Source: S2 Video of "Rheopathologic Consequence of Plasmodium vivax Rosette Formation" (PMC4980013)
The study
The authors use blood from patients with vivax malaria, thawed and matured in culture, to measure mechanical properties of infected red blood cells and of rosettes (infected cells with uninfected red cells attached). They use micropipettes and microfluidic chips.

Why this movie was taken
It is one of several microfluidic assay videos, and shows one P. vivax-infected patient sample. Red cells, infected and uninfected together, are suspended in PBS with 1% BSA and injected into a transparent PDMS chip with 4 µm slits, coated beforehand with BSA to limit sticking to the walls. The stated driving pressure gradient is 0.1 Pa/µm. It is a single transmitted-light view with no fluorescent marker; colours do not report a molecule. Nothing is labelled in the frames, and there is no clock or scale bar. The 4 µm slit width is the only stated size reference. There are 102 frames; the frame interval for this video and the flow direction are not stated.

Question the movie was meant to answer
How do the cells of this sample behave at the channel openings, and what can be made out about individual cells?

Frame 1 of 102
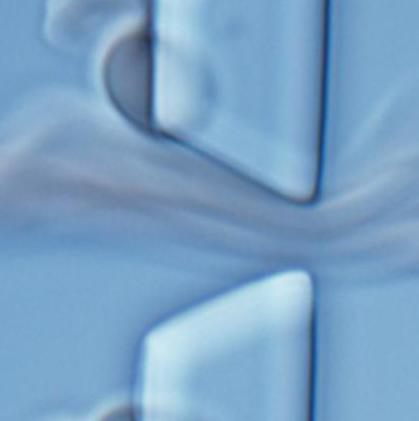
Red cells in this sample, from a patient with vivax malaria, are being driven through slits only 4 µm wide, narrower than a resting red cell (about 7–8 µm). A normal cell gets through because its membrane area exceeds what its volume needs and its spectrin skeleton lets it fold and stretch without much change in area. In other work most circulating *P. vivax* stages keep their host cells generally deformable (PMC8154101), unlike the stiffened cells of *P. falciparum*, while attachment of even one red cell stiffens the infected cell (PMC4179239), so rosettes should pass less easily. The slit therefore tests deformability and adhesion together, much as a narrow vessel or splenic slit would.

Cells are already in transit: they smear into streaks that converge through the funnel and fan out beyond the gap, too fast for this exposure to resolve single cells. The slit is open, with no cell plugging it. One smooth, rounded cell, roughly red-cell sized, lies half beside the broad face of the upper pillar and half across it, its outline continuing more faintly over the pillar; part of another does the same at the lower pillar. They have probably slipped partly into a thin space above or below the pillars, which would slow them, and they are probably upstream, which would mean flow toward the narrow end. I see no pigment or parasite that would identify either as infected, and no clear rosette.

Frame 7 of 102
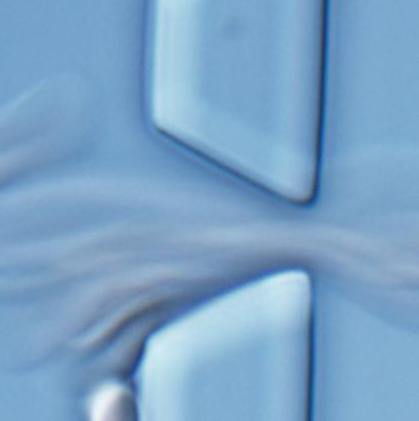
Red cells keep clearing the slit, and one probably records its whole passage: a narrow track nearly 20 µm long starts at the lower pillar's broad face, bends around its corner, follows the funnel wall through the gap and curves behind the pillar. A track so much longer than a red cell in one exposure means that the cell ran through without stopping, folded to roughly 1.5 µm across, well inside the slit. The track alone does not give direction.

Other cells pause briefly beside the funnel. The rounded cell at the upper pillar is gone one frame later. Another then lies bent into a crescent around that pillar's corner, its end drawn out toward the slit, and several appear in turn at the lower pillar's corner, the last beside a smear leading into the funnel. Flow probably stagnates against the broad faces, and some cells seem partly caught over the pillar, so they slow enough to be resolved before shear pulls them around the corner. Bending this far suggests a compliant membrane and spectrin skeleton. The slow cells on the wide side fit flow toward the narrow end, but do not prove it.

No cell plugs the gap. Transit outpaces the frame rate, so I cannot tell infected from uninfected cells, or recognise a rosette.

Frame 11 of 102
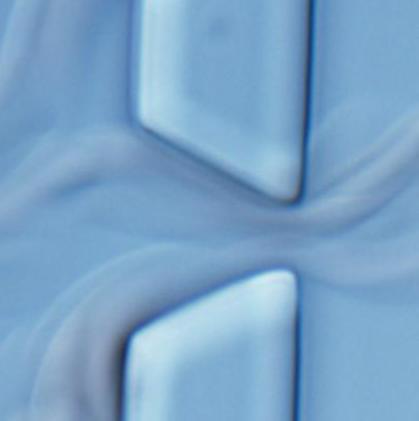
Red cells continue to pass the slit without jamming, and their supply is uneven: traffic thins to almost one faint stream, then thickens again along both funnel walls. At the lower pillar, a cell appears folded, then one lies as a crescent against the corner, and by now only smears bend around it. Shear is probably bending membrane that has area to spare; I cannot tell whether these are the same cell.

A rounded cell beside the upper pillar's broad face, probably the same one, stays for two frames before streaks replace it. The angular line inside it could be a membrane fold or its dimple, and is not evidence of a parasite.

Rounded outlines also appear briefly beyond the gap. One continues across the lower pillar and is probably spread partly above or below it, at a different depth from the slit. These might be cells regaining shape after transit, but no cell is followed through. No rosette is recognisable.

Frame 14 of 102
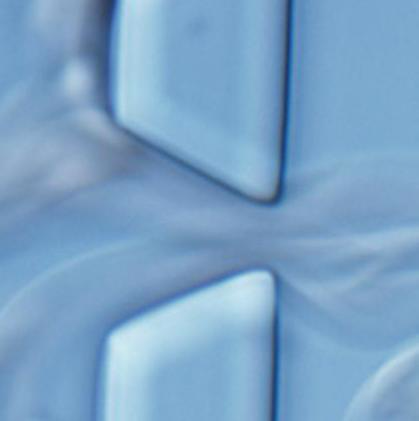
Red cells reach the slit in bursts, and the gap clears each one without plugging. A narrow, upright cell sits briefly against the lower pillar's broad face. One frame later it is gone and the wide side is nearly empty, while streaks still fill the throat and the far side. That looks like the tail of a batch draining through, which modestly favours flow toward the narrow end, although the front of a batch moving the other way could look similar.

A denser crowd then gathers at the upper pillar's corner, with bright patches and overlapping smears. These are probably several cells bunching or folding where the flow turns. A rosette is possible, but no central cell with attached neighbours can be made out.

Beyond the gap, smooth curved cell edges appear well to the side of the streaks, probably in slower fluid behind the pillars. They suggest rounded cells, but their passage was not seen, so they do not show shape recovery.

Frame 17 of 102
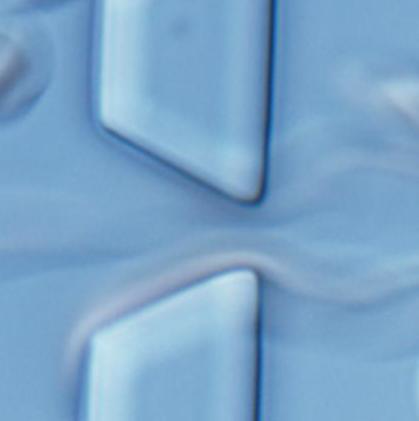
Red cells beside the lower pillar seem to go from resting to sheared around its corner within about two frames. A small rounded cell appears against the broad face, then a cell lies folded nearer the corner. By the current frame only a thin track hugs the wall from that face, around the corner and past the tip. If this is one cell, the order strengthens the case for flow toward the narrow end. The track's length records motion during exposure rather than cell stretch, so the folding is the better sign of a compliant membrane.

The crowd at the upper corner cleared within one frame, so it neither plugged the slit nor stuck durably. Whether its cells were bound as a rosette remains unknown.

Beyond the gap, a broad, pouch-like outline appeared for one frame, probably a slower cell still deformed. Upstream, if that direction is right, a rounded cell now shows a thick oblique band, which could be a fold, a tilted dimple or an overlapping cell; it does not establish infection.

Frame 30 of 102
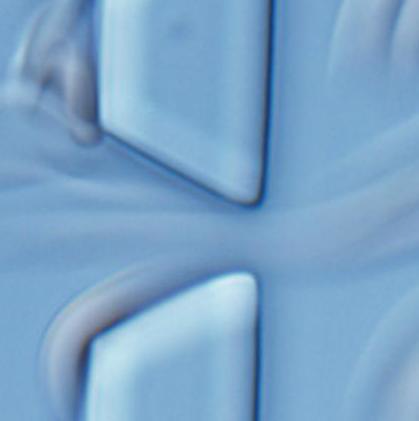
Red cells reach the upper pillar in groups, fold at its corner and are swept into the slit. After blurred traffic there, a sharply resolved, crowded group sits against the broad face, one member pushing a smooth, rounded lobe, narrower than the slit, around the corner. One frame later that group is gone and a dark smear runs along the funnel wall toward the gap. A lobe pointing toward the slit, followed by this clearing, is the best evidence so far for flow toward the narrow end. The lobe is probably membrane and cytoplasm drawn out by shear, as a compliant spectrin skeleton allows.

A single cell shows the same folding more cleanly a few frames later: about 8 µm along its curve and narrower than the slit, it wraps the upper corner as a smooth sausage with one end in the funnel, and has left by the next frame.

Another crowded group occupies the face now; because the site emptied in between, it is probably a new arrival. Either group could be a rosette or just crowded, folded cells, as no infected centre is recognisable. At the lower corner, cells drape around the edge twice, with blur exaggerating their length. Neither site retains cells durably, and the slit never plugs.

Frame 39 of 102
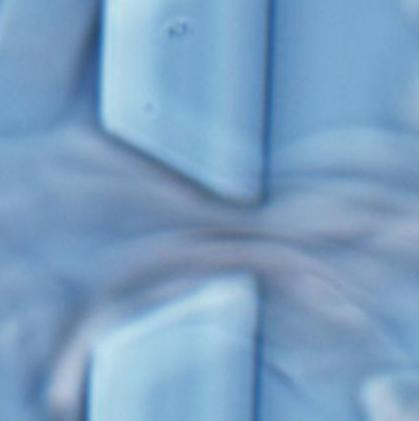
Red cells now arrive in a denser wave, and the slit absorbs it without plugging: by the last frame overlapping smears nearly fill the throat, yet its traffic still fans out beyond the gap. At the upper pillar, the earlier group has mostly gone one frame later, leaving a thin cell flat against the wall. A stack of several rounded cells follows, one continuing faintly across the pillar as if partly caught over it, and is replaced within a frame by a single rounded cell with a crease-like line. Later, several smooth folds bend around the corner, ending in blunt tips toward the slit, and are gone one frame later.

Those folds are probably neighbouring cells, or one pleated cell, bending as spectrin-supported membrane with area to spare yields to shear. Their joint disappearance could mean a rosette moving whole, but separate cells swept off together would look alike. The small ring-shaped outline above them could be a dimpled or folded cell, not evidence of a ring-stage parasite.

The lower corner holds a cell whose outline also crosses the pillar, then loses a crumpled cell and receives another that drapes into the funnel. The final softness is partly a focus shift, since the pillar edges blur too.

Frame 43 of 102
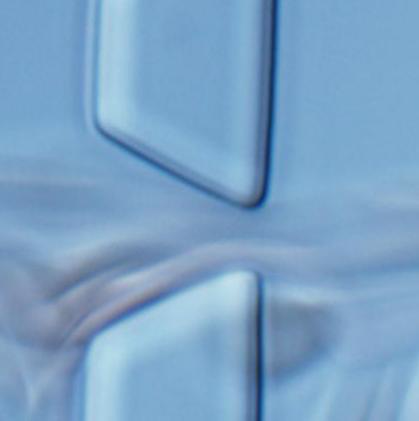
The dense wave drains without leaving a plug. Traffic falls to faint streams, then a new group of red cells reaches the lower pillar's corner. Several strands converge there and run along the funnel wall into the gap, so these are probably neighbouring cells folding and shearing together. A rosette is still possible, but no infected centre or cell-to-cell attachment is visible.

Single cells show more at the upper face. One, a rounded disc about 7 µm across, lies half beside the pillar as a dark half-moon and half over it as a paler outline, and is gone one frame later. It has probably slid partly into a thin space above or below the pillar; in a companion recording of this assay, still cells span pillar edges in the same way for many frames. Such a half-moon is therefore not simply a cell flattened by flow. Another cell then lies at the face with a curved inner fold, probably a cupped or tilted disc, and also leaves within a frame. Cupping and quick release suggest a compliant membrane and spectrin skeleton, though neither cell can be called infected.

Beyond the gap, a blunt, probably slow cell lies behind the lower pillar; its passage was not seen.

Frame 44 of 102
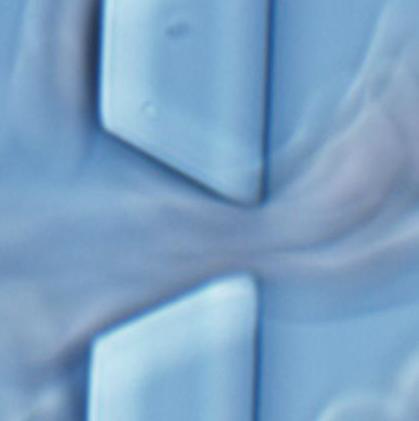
Red cells again crowd the slit without plugging it, and those beyond the gap now spread into a broad, curved plume behind the upper pillar. If flow runs toward the narrow end, these cells are probably slowing and fanning out as the channel widens. The smooth, fold-like margins suggest several deformed cells overlapping. A rosette moving through is possible, but I can make out no infected centre with attached cells. The plume's bend shows only that the local stream is lopsided, perhaps because of neighbouring cells or slits, and its width is partly motion blur.

The strands at the lower corner and the blunt cell behind that pillar are gone, so neither was durably stuck. Rounded cell edges appear farther out in the lower far side. The pillars have not moved and the small marks inside the upper one are those seen during the earlier dense wave, so this is the same slit at a slightly different focus. Whether the rounded cells recovered shape after passing through cannot be told, because their passage was not seen.

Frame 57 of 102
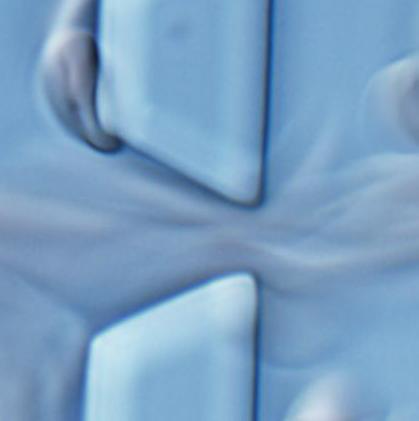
Red cells are being folded over the pillar corners, where slow fluid at the broad face, or a rim caught over the pillar, probably holds one end while faster funnel flow pulls the other. While traffic stays dense, a kinked cell hangs over the upper corner, a looped cell takes its place one frame later, then a smooth, bent sausage shape lies farther along the funnel wall; by the next frame only blur remains there. If these are one cell, its advance supports flow toward the narrow end, but the loop differs enough that they may be successive cells. The sausage's folded width is less than the slit's, as expected if spare membrane and a compliant spectrin skeleton let a disc fold. The newest cell there is pleated, with a narrow, blunt tip leading. Another hooks over the lower corner and also leaves, so none of these shows lasting adhesion.

Earlier, a rounded cell lies mostly across the lower pillar near its tip for two frames, its dark rim bulging into the funnel, so some cells spread over the pillars. Behind the lower pillar, a cup-shaped cell is seen twice, two frames apart but not between, so these are probably different cells and show no recovery. Infection and rosetting remain unidentifiable.

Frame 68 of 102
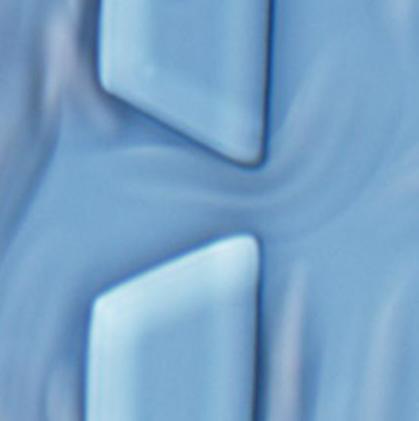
Red cells still fold at the pillars and clear the slit without plugging it. At the upper corner the pleated cell gives way to a flattened crescent along the face, which is also gone a frame later; a larger, deeply creased cell bent over the lower corner leaves as fast. At the upper face, a rounded cell flattened on the wall side is replaced by the largest mass so far: several creased lobes, about 8 by 10 µm in the part in view, piled against the face with one fold turning around the corner. It is gone within a frame, leaving a single smooth cell.

That mass is larger than one red cell, so it is probably several cells together, and it is a better rosette candidate than the earlier crowds. Crowded cells caught where the flow stalls would look the same, and no infected centre can be made out. A later cell with several blunt ends near the corner could be one pleated cell or a small cluster.

Traffic thins to faint streams by the end. Beyond the gap, the streams repeatedly curve behind the upper pillar, while separate arcs rise behind the lower one, probably cells from a neighbouring slit. The bend therefore probably reflects shared downstream flow rather than any cell property. In the last frame both pillars have shifted together, so the view moved.

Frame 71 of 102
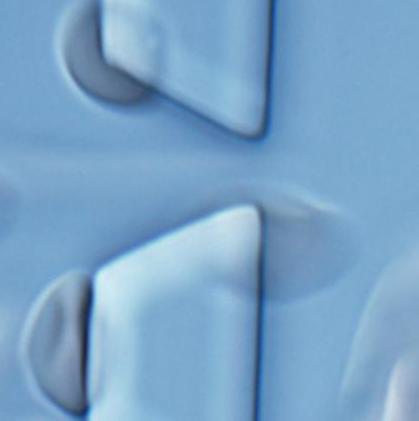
Red cells come through in one modest burst, well below the earlier dense waves, then traffic drops to a faint streak, again without a plug. The stream bends behind the upper pillar at first, then runs straighter as a creased crowd appears beyond the gap. That crowd is gone one frame later, so I cannot tell overlapping cells from a rosette.

In the thinner traffic, single cells stand out. A smooth half-moon with an inner fold lies against the lower pillar's broad face, its length about twice the slit width and so about one red cell. A crescent sits at the upper corner, and a broad oval lies just past the lower tip. The oval is wider than the slit, as expected if a compliant membrane and spectrin skeleton let it re-expand, but its passage was not seen.

The crescent and the oval both continue faintly across the pillars, and the half-moon has a narrow pale rim there. Such cells are probably discs spread partly above or below a pillar, so their visible crescents are not bends; clear folds are safer evidence of bending. No cell is identifiable as infected.

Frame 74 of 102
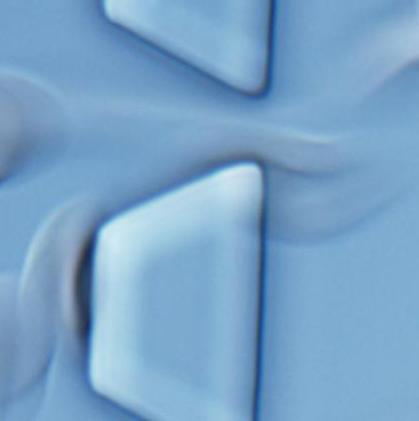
A fresh group of red cells enters from the wide side and clears the slit without plugging it. Creased cells first gather at the funnel mouth while the gap is empty. One frame later a stream runs along the lower wall, through the gap and beyond, which strengthens the case for flow toward the narrow end.

The half-moon cell leaves the lower face within one frame. A crowd replaces it, a rounded cell with folded neighbours drawn around the corner, then gives way to bent, elongated shapes. The view has moved, exposing this pillar's other corner. Strands point toward both corners, so cells here probably stall where flow divides between neighbouring slits, and compliant membrane bends as shear pulls it either way. The crowd could be a rosette, but no infected centre is recognisable.

A large rounded outline lies mostly within the upper pillar and emerges past its back edge, so this cell is probably spread above or below the pillar. Some cells may therefore bypass the slit.

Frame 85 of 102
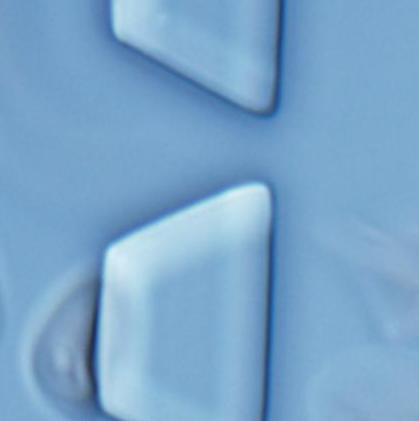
Red cells here are being parted by the flow at the lower pillar's broad face. After lighter traffic, a dense wave fills the slit and two lobed groups press against that face, separated by a sharp boundary. The upper group, creased and drawn into tapering folds, drapes around the corner into this funnel; the lower curves the opposite way. Such pile-up on the broad face, with nothing similar pressed against the pillar's back, strengthens the case for flow toward the narrow end and for stalling where flow divides. Compliant membrane and spectrin skeleton probably yield to the opposing pulls. A rosette being pulled apart might look similar, but no infected centre is clear, and in other work vivax rosettes withstand a range of physiological shear (PMC4179239).

One frame later broad, softer cells lie at the face and a creased cell with a bright centre sits beyond the gap; by the next the gap is empty, with a disc-like outline about 8 µm across just upstream. Then the upstream fluid also clears, so the half-moon that next appears at the face is probably a different cell. Its pale inner streak looks more like a crease or dimple than the discrete grains of a parasite, making it at most a weak infection candidate.

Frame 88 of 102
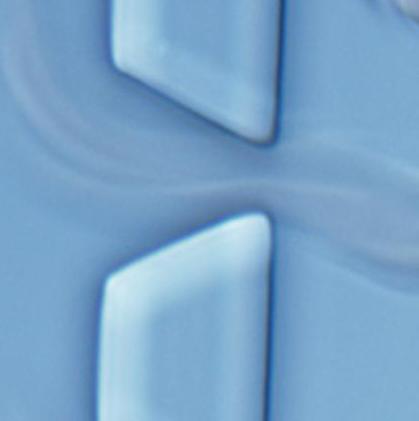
The half-moon cell lets go of the lower pillar's face within one frame, so it shows no lasting adhesion. A smear along the lower funnel wall could be this cell leaving, but its inner marks cannot be followed, and its infection status and route stay unknown.

Red cells then refill the empty gap. A single broad stream gives way to thinner ones along both walls, and finally to a band that sweeps in around the upper pillar's corner. None stalls at the throat, as expected if compliant membrane and spectrin skeleton let these cells fold quickly, though their shapes in transit are blurred.

Beyond the gap, the stream now turns behind the lower pillar, opposite to before. This reversal supports a changing downstream flow, perhaps altered by neighbouring traffic, over any cell property. A soft, rounded shape wider than the slit sits in that pillar's lee for one frame, possibly a cell re-expanding in slower fluid, but its passage was not seen. No rosette is recognisable.

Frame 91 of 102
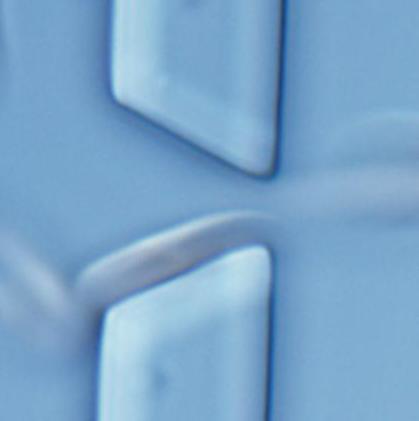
A red cell bends around the lower pillar's corner and is then probably drawn into the slit. It first appears sharply resolved and sausage-shaped, about 8 µm along its curve and 3 µm across, with one blunt end already in the funnel. One frame later the corner is bare, and a narrow band lies along the funnel wall past the tip. If this is the same cell, it supports flow toward the narrow end. A compliant membrane and spectrin skeleton would allow such a fold, narrower than the slit, though motion blur probably exaggerates the band's length.

The bent cell has a pale half and a darker half, meeting at a sharp edge, with a few faint grains. That could be one side of the cell folded over the other, two overlapping cells, or a parasite; without discrete pigment it is only a possible infection candidate. The band's faint central dark patch cannot be matched to it. No attached neighbours suggest a rosette.

Before this, a broad but fairly light stream hugged the upper wall and cleared without plugging. The outflow, first bent behind the lower pillar, then straightened as traffic thinned.

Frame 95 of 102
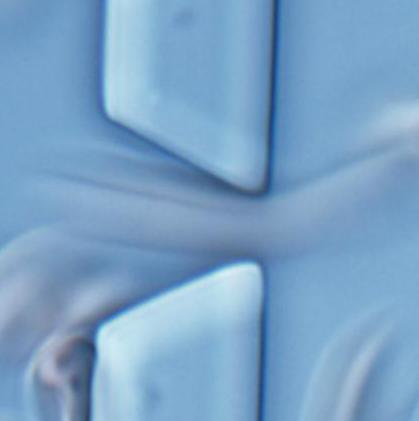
The red cell that lay in the funnel is gone one frame later, so even the dark-patched cell, if it was that one, shows no lasting adhesion. The funnel then empties while a faint streak remains beyond the gap, the tail of a batch that fits flow toward the narrow end. Two thin streams and then a denser band refill the slit without plugging it.

In the lower pillar's lee, a smooth oval cell about 7 by 5.5 µm appears for one frame, near the size of a single red cell. Its outline continues across the pillar, so it is probably spread partly above or below it, and it does not demonstrate recovery after transit.

A crumpled cell or tight cluster now presses against the lower pillar's face, with softer cells alongside. Its sharp inner marks could be creases, overlap or parasite; no infected centre establishes a rosette. Meanwhile the outflow swings from behind the lower pillar to behind the upper within a frame, further evidence of fluctuating downstream flow.

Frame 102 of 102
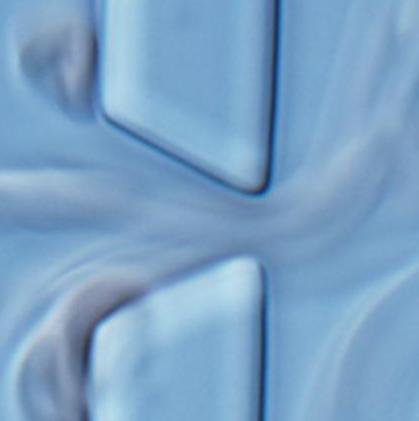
The sample's best infection candidate appears at the lower pillar: once the crumpled cell leaves within a frame, a half-moon cell about 6.5 µm long sits at the face for two frames, its tip over the corner and its rim continuing faintly across the pillar. Several discrete dark grains and bright spots, rearranged between the two frames, look more like a parasite with haemozoin than a single fold or dimple would. They resemble the grains of infected cells in companion recordings, though without those cells' clear golden pigment, so infection is likely but unproved. The cell is then gone, so again there is no lasting adhesion; its passage was not seen, so its deformability in the slit remains untested here.

Traffic then thickens from a faint stream to a broader, moderate wave without plugging. A blunt cell points at the lower corner, and one frame later a band about 10 µm long drapes around it into the funnel, probably compliant membrane folding under shear, though perhaps more than one cell. A creased cell or cluster also rests at the upper face.

To the end, cells pause at the pillars, not in the gap. Infected and uninfected transit cannot be compared, and no rosette is confirmed.

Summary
Red cells in this sample cross a 4 µm slit, narrower than their resting diameter, probably because spare membrane area and a compliant spectrin skeleton let them fold. With no clock, times are frame numbers. Cells pass in uneven waves: thin traffic around 18–23, dense waves around 34–39 and 44–60, an empty gap at 72 and 83–85, and moderate traffic again at 102. No cell lodges in the gap in any of the 102 frames. One track nearly 20 µm long (frame 6) runs from the wide side through the gap and beyond in a single exposure, so that cell probably passed without stopping. Resolvable cells pause at the pillars' broad faces and bend around the corners: a smooth sausage at the upper corner (25), a pleated cell there (57), a bent cell at the lower corner (90). The pauses last one or two frames. Flow toward the narrow end fits this order, and in companion recordings of the same assay blocked cells are held on the wide side. Several half-moon cells (1, 40, 97) continue faintly across a pillar, so they are probably discs caught partly above or below it rather than bent cells. Recovery of shape after transit was never followed.

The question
Partly. Cells fold at the pillar corners (25, 57, 90), stream through the gap (1, 44, 102) and neither plug it nor stick durably to the pillars, so the sample as a whole passes readily. In companion recordings, infected trophozoite and schizont cells visibly fill the opening for many frames; nothing like that occurs here. Individual cells can be made out only where they slow, as half-moons, pleats, creases and bent sausage shapes; transit itself is too blurred to measure deformation or speed. The grainy cell at 97–98 is the best infection candidate; those at 85 and 90 are weak, and none is confirmed. Crowds at 21, 30, 62 and 73 could be rosettes or mere overlap, the mass at 62 being the largest. The movie therefore cannot compare infected with uninfected cells, or show what rosetting does to passage.

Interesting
1. Cells linger at the broad faces rather than in the slit (1, 57, 85, 97). Dividing flow may stall them, as at a vessel branch, or they may be caught in a thin space between pillar and chip wall (40, 46, 73), which would also let some bypass the slit. Confidence is moderate that both occur. Focusing through the chip's depth, with high-speed imaging of tracer beads, would separate them.

2. The grainy cell (97–98) leaves about as quickly as others, and a two-toned cell bends narrower than the slit (90). If infected, they would be non-adhesive to the BSA-coated wall, and the second compliant. Confidence is low, because creases can look like parasite or pigment, and the first was not seen in the slit. A live DNA stain plus polarised light for haemozoin, with single-cell tracking, would settle it.

3. Cells arrive in clusters (21, 30, 62, 73) while the outflow bends in changing directions (44, 88, 95). Clusters may be rosettes, which elsewhere stiffen the infected cell and resist physiological shear (PMC4179239), or uneven supply; the swings probably reflect traffic in neighbouring slits. Confidence is low for binding and moderate for shared flow. Wide-field imaging of several slits, using red cells low in glycophorin C, would help: such cells rosette poorly with *P. vivax* (median 6% against 35%), whereas antibody to glycophorin C has only a small effect (PMC7050047).

